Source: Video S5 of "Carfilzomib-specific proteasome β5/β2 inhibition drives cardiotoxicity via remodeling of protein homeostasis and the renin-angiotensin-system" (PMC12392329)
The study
The authors compare two proteasome inhibitors used against multiple myeloma, bortezomib and carfilzomib, which block different sets of proteasome subunits, and test what each does to heart muscle cells in culture and in mice.

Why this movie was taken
It belongs to a set of before/after pairs (DMSO, bortezomib, carfilzomib) used to measure spontaneous beating. Cardiomyocytes isolated from 1 to 3-day-old BALB/c mouse pups were grown for 3-4 days into a confluent beating monolayer on laminin. About 10 s were recorded at 60 frames per second before and after 1 h with the compound (carfilzomib dose 2,500 nM). Single panel: unlabelled cells in greyscale, no fluorescent marker. Red arrows are motion vectors calculated by MATLAB image analysis, showing local movement. No clock or scale bar is visible in the supplied frames; playback speed is not stated.

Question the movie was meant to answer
How do the cells in the monolayer move during spontaneous beating in this condition, where, how often and in which directions?

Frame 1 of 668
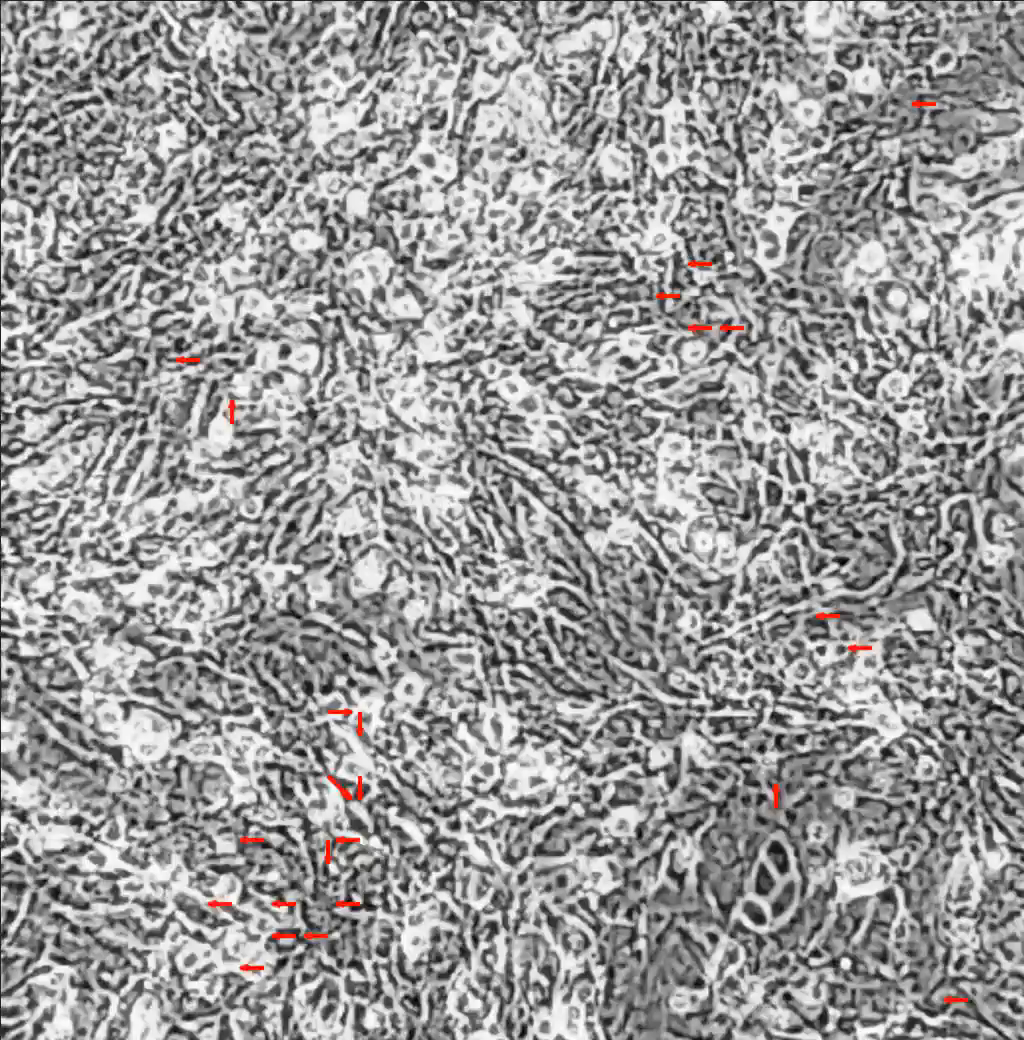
This is a sheet of neonatal mouse heart muscle cells, packed edge to edge on laminin, probably with some fibroblasts among them. In such cultures, cells with unstable resting potentials fire spontaneously and gap junctions carry the action potential to their neighbours. Calcium entering through L-type channels releases more from the sarcoplasmic reticulum, and myosin then shortens the sarcomeres; the cells relax as calcium is pumped back. Because neighbours adhere to one another, a shortening cell also drags on passive ones, so a motion vector marks displacement, not necessarily active contraction. Proteasomes clear damaged proteins, including sarcomeric ones, and the experiment asks whether inhibiting them alters beating. Whether this sheet has already had its hour in carfilzomib is not settled.

At this instant most of the sheet is mechanically quiet. Only about two dozen sites move, the largest group in one patch and a smaller one in a separate bundle of aligned, elongated cells. Many vectors share a direction, but within the largest patch some point elsewhere, as expected if differently oriented cells pull on each other. The short, mostly axis-aligned vectors suggest displacements near the detection limit, so this could be an early contraction, late relaxation or residual noise. The sheet looks continuous, with scattered bright round cells that may be loosely attached or dying.

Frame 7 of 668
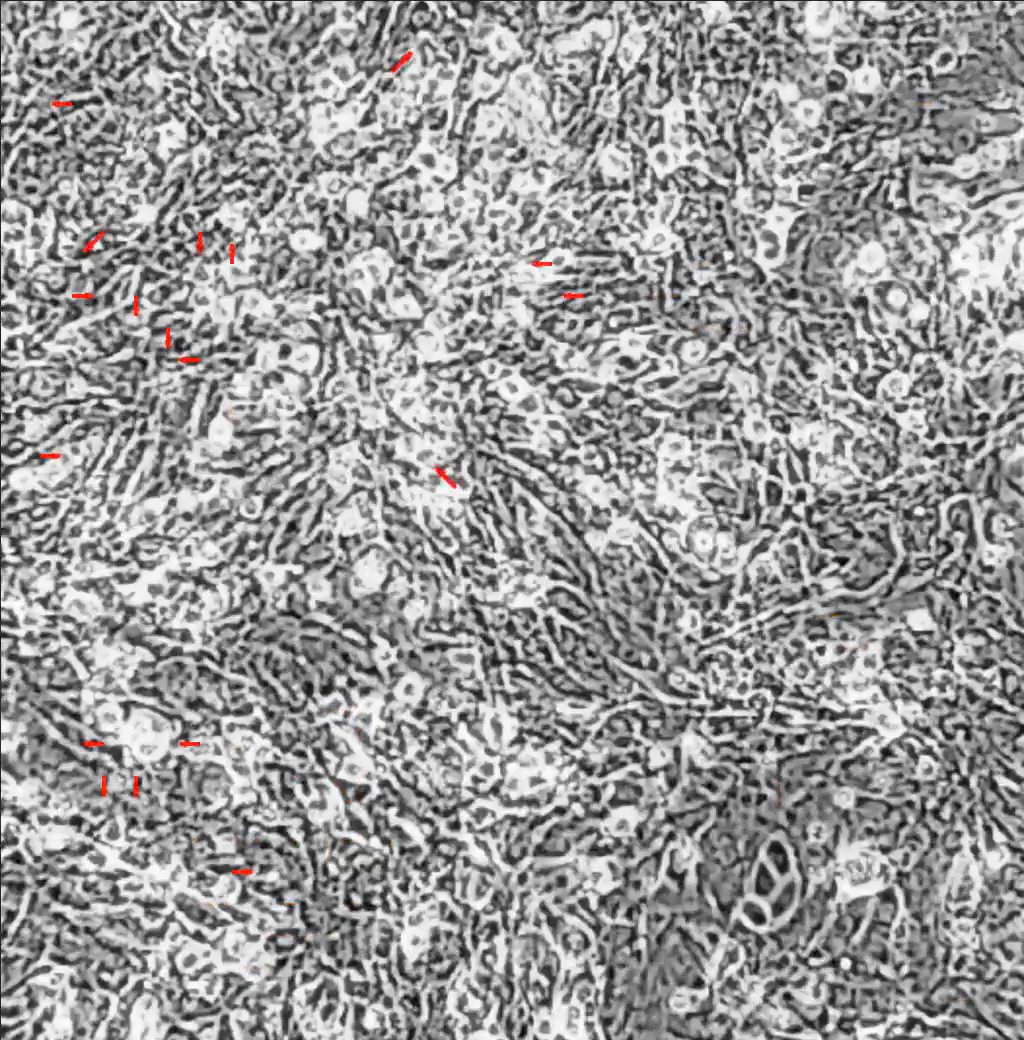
The sheet finishes a relaxation, rests briefly, and then begins to move again. The displacements in the first patch shrink away within a few frames and the whole sheet is still for about 0.05 s. That weakens the early-contraction reading, since shortening should have grown and recruited neighbours; the end of a relaxation, with calcium being pumped back and cross-bridges detaching, fits better.

About eighteen other sites then move, mainly in two groups on one side of the sheet, with mixed directions and no visible change in cell shape. They follow a silence and are not the cells that were just settling, so they are probably the first to shorten in a new beat, reached first by an action potential that starts on or enters from that side. Mixed directions do not count against this, because differently aligned cells shorten along different axes. Small, poorly coupled clusters twitching separately, or noise, remain possible with so few short vectors. Conduction through gap junctions would carry a real beat to the rest of a field this size within tens of milliseconds.

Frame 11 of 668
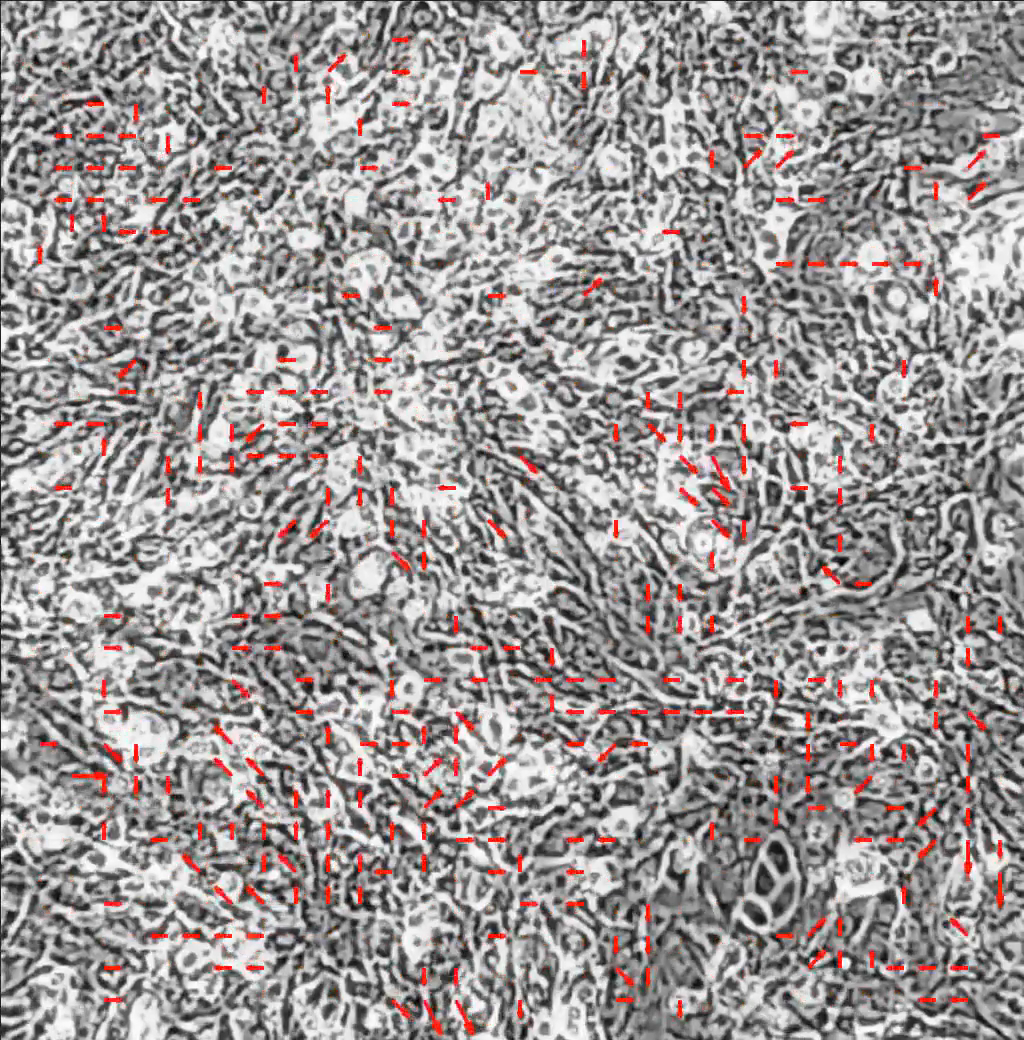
The sheet now moves almost as a whole, which fits the start of a coordinated beat. Displacements jump from about eighteen sites to nearly the entire field within one frame, roughly 17 ms if no frames were dropped. Gap-junction conduction is fast enough for that; contraction passed along only by cells tugging on neighbours would probably spread more patchily.

Neighbouring cells move together, but directions differ between patches, and in one they converge from opposite sides. A stage shift would have carried everything one way. More likely, cells bundled along different axes shorten together, with stronger regions stretching weaker ones.

Three frames later motion is sparser but still spans the sheet, and some groups keep their direction, so they have not clearly reversed into relaxation. The vectors are drawn on a finer scale at onset, so strengths cannot be compared.

The side that moved in the previous note is also slightly ahead in this shortening, which supports reading those groups as the beat's first motion.

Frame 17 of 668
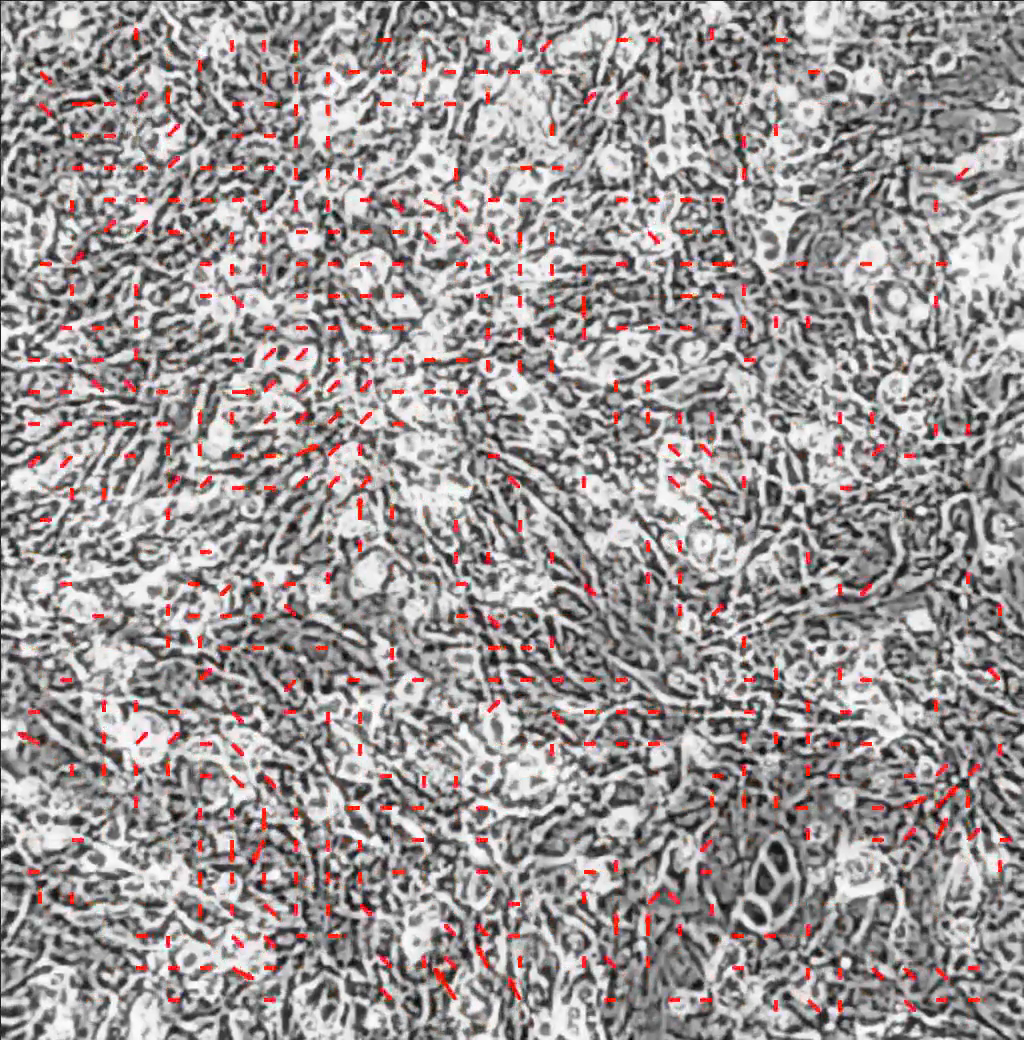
The sheet now appears to relax: patches displaced by the contraction return along roughly the same axes. In the fan of elongated cells near the middle, motion ran outward along the strands in the previous note; it is mixed and sparse one frame later, then runs strongly back by the fourth frame. Cells near one edge also reverse, so this is a sheet-wide turnaround, as expected if one conducted action potential timed them all.

The quiet sheet before the first movement favours contraction then relaxation, although vectors alone cannot tell shortening from recoil. Underneath, calcium is probably being returned to the sarcoplasmic reticulum by SERCA and expelled by sodium-calcium exchange; cross-bridges detach, and titin and stretched neighbours help restore cell length.

The reversal takes at most about 70 ms if no frames are missing. Return motion keeps its direction through the last frames, so relaxation is probably unfinished. A single cycle shows preserved coupling, but gives neither beating rate nor treatment status.

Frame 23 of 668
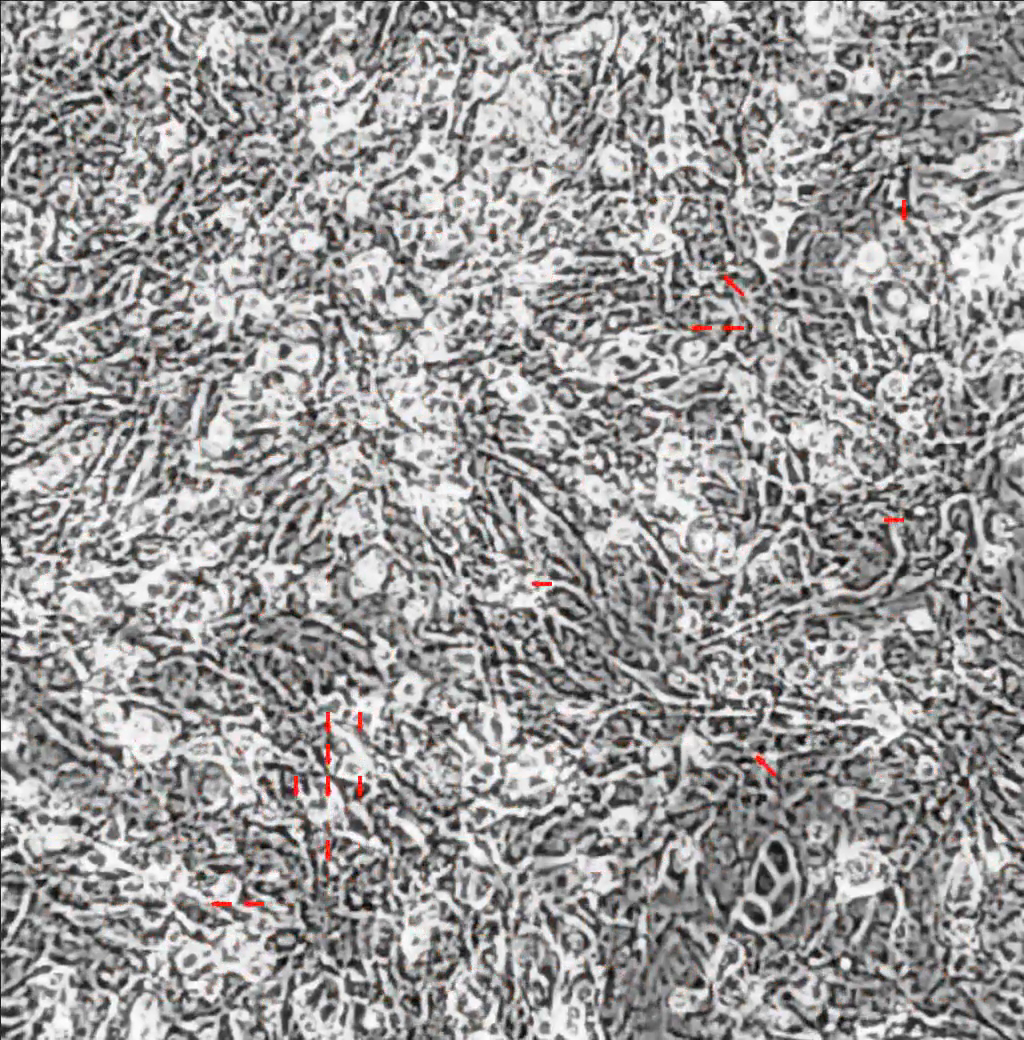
The heart muscle cells are finishing relaxation, and the sheet is almost at rest. Return motion is still widespread two frames into the interval, then breaks up into separate patches, and by the end only about a dozen sites move. The last movers, mainly a bundle of aligned cells and a smaller group on the opposite side of the sheet, largely keep the directions they had three frames earlier. That fits slow, continuing recoil better than a new contraction or random noise.

Calcium is probably nearing its resting level, with few cross-bridges still attached. Some regions may settle later because their calcium clears more slowly, or because stretched neighbours and matrix keep pulling them; the vectors cannot separate these.

From sheet-wide onset to near-stillness takes about 0.25 s if no frames are missing. The sparse ending resembles the opening of the movie, supporting the idea that it began in the tail of an earlier beat. A second beat is needed to measure rate.

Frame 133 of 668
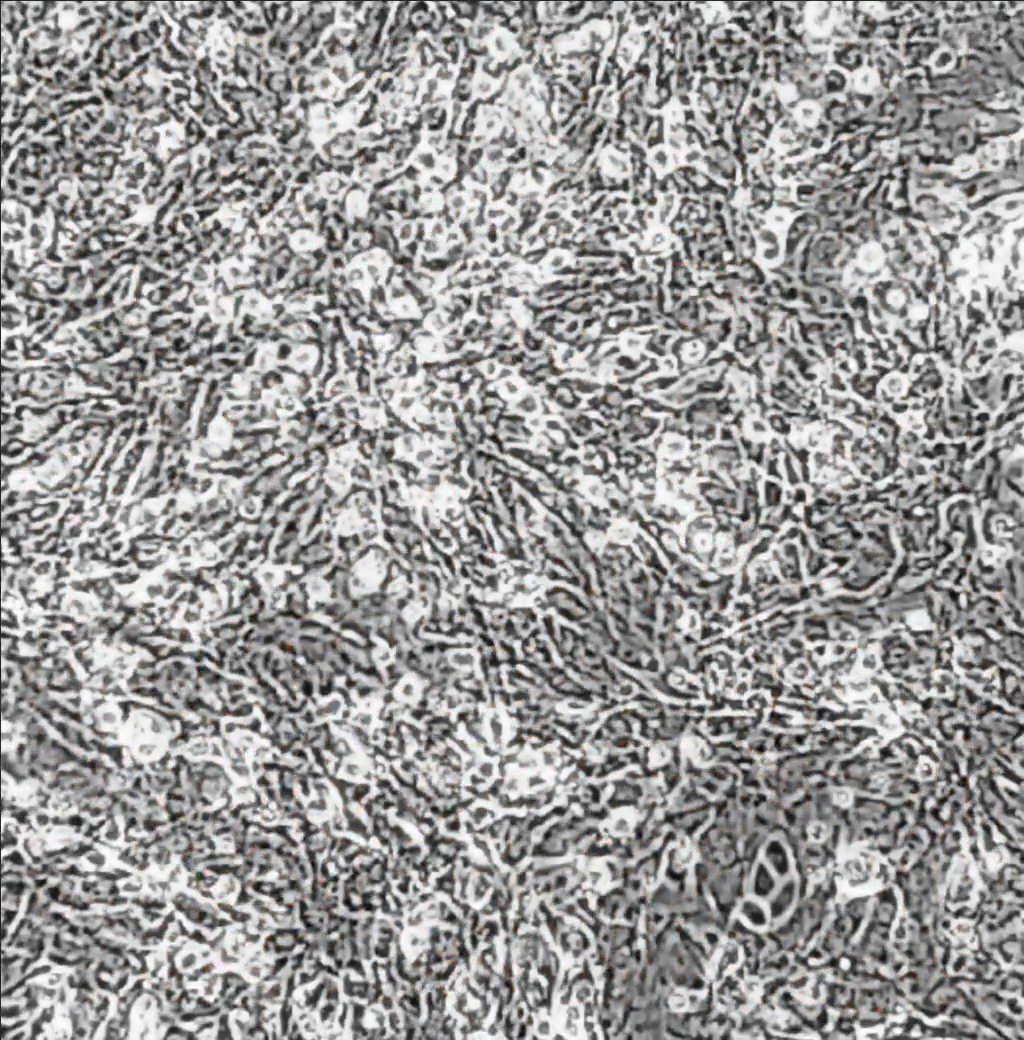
The sheet is still beating as one coupled tissue and has now come to rest between beats, about 1.8 s on if no frames were dropped. Its latest beat repeats the first: from stillness nearly the whole field moves within three frames, motion thins around the turnaround, then cells return along similar axes. The aligned bundle that settled late before is again among the last to move, returning the same way, as is the group across the sheet. That repetition argues against noise and suggests local differences in fibre alignment, stiffness or calcium clearance.

Movement lasts roughly 0.2-0.3 s, close to the first beat, so calcium release and removal probably keep similar timing. A cycle of about 22 frames would mean roughly 160 beats per minute, though this is provisional.

Bundles and round cells keep their places, so recoil restores the sheet without obvious lasting contracture or detachment. Stable beating over this short span does not reveal treatment status.

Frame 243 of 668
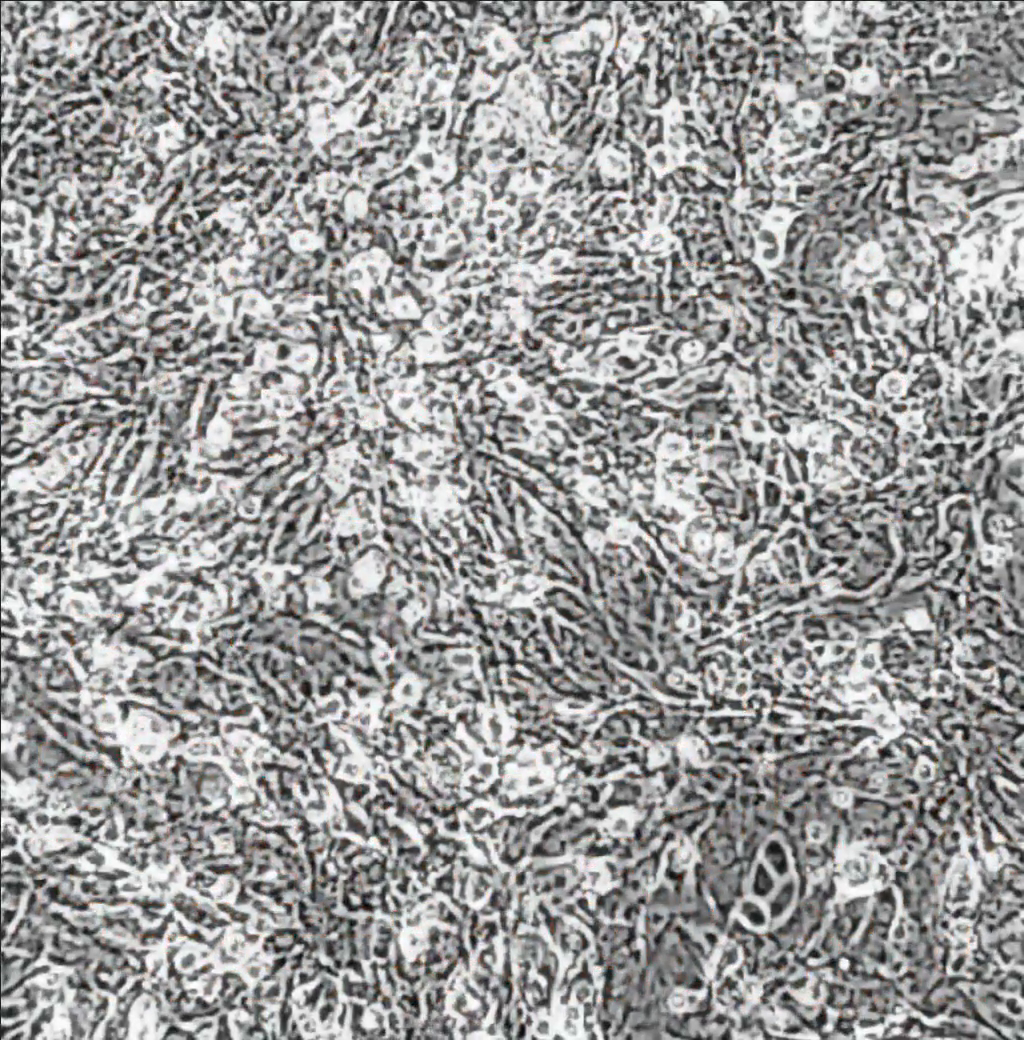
The cardiomyocytes are still firing as one coupled sheet and are again at rest, about 4 s into the movie if no frames were dropped. Their latest beat starts across nearly the whole field within three frames, so gap-junction conduction shows no sign of fragmenting.

The fan of strands near the middle again moves outward, then back. Outward motion is largely spent within five or six frames, whereas return takes about ten and is staggered: cells on one side of the fan recoil strongly first, and the neighbouring strands a few frames later. Fast shortening followed by slower, uneven relaxation fits rapid calcium release and slower SERCA uptake, with local stiffness or passive dragging possibly adding the stagger.

If the rhythm stayed regular, this onset fits nine or ten cycles since the first, roughly 150-170 beats per minute, so 160 remains plausible. Cells return to their former places, without visible contracture or detachment, which still does not reveal treatment.

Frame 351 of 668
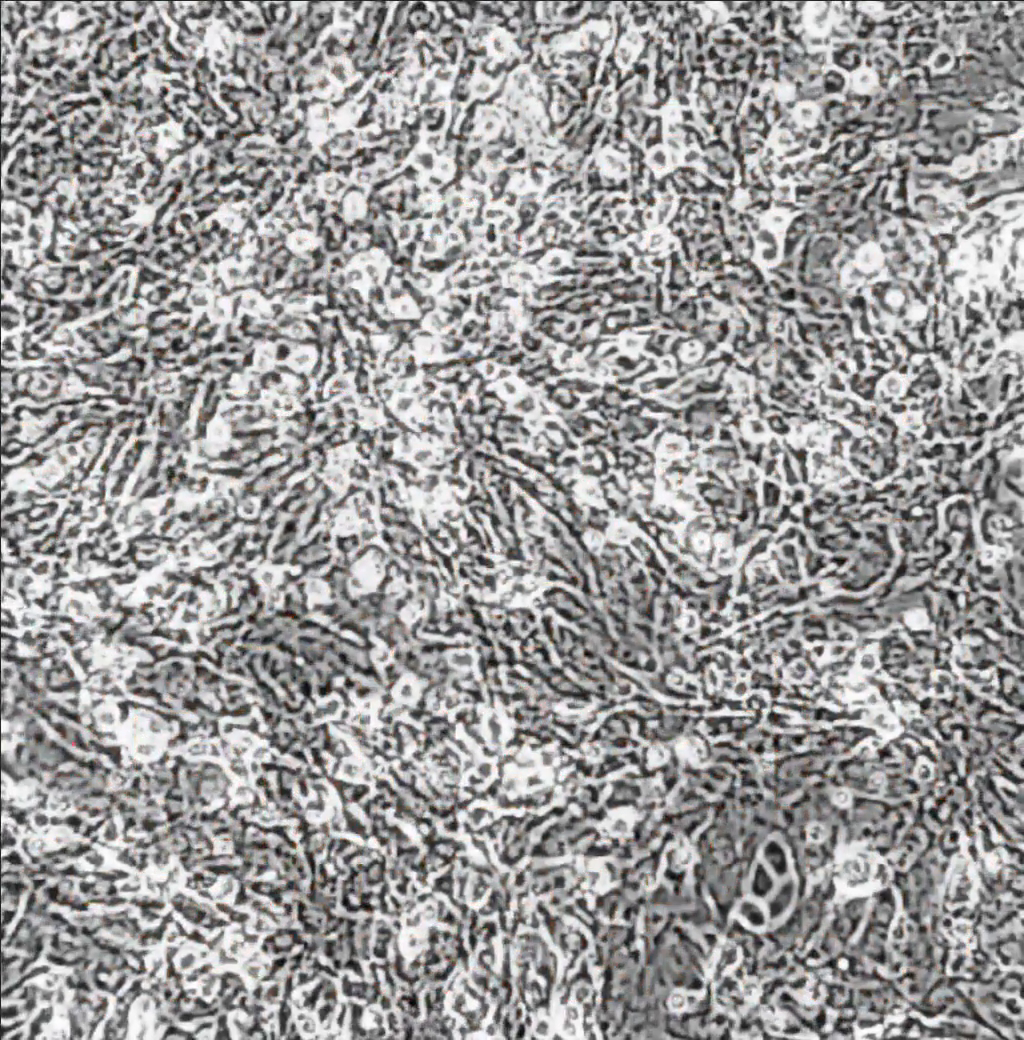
The cardiomyocytes keep the same beat about 1.8 s later: sheet-wide activation, a turnaround, slower recoil, then rest. Nearly the whole field moves within three frames of stillness, so gap-junction coupling still seems intact. Motion thins to scattered sites about five frames after onset, then return motion spreads again and fades over eight to ten frames.

The staggered recoil in the central fan also recurs. Strands on one side pull back first, while neighbouring strands move most strongly about five frames later, some apparently in opposing directions. Repetition makes a stable local property likely, such as stiffness, fibre alignment or calcium clearance; the opposing motion suggests already relaxing neighbours tug on cells still settling.

This onset fits 14 or 15 regular cycles since the first, about 155-170 beats per minute. Bundles and round cells keep their resting places, so relaxation remains complete enough to prevent visible contracture. Proteasome effects would probably build over minutes to hours, so steadiness across seconds cannot identify the treatment.

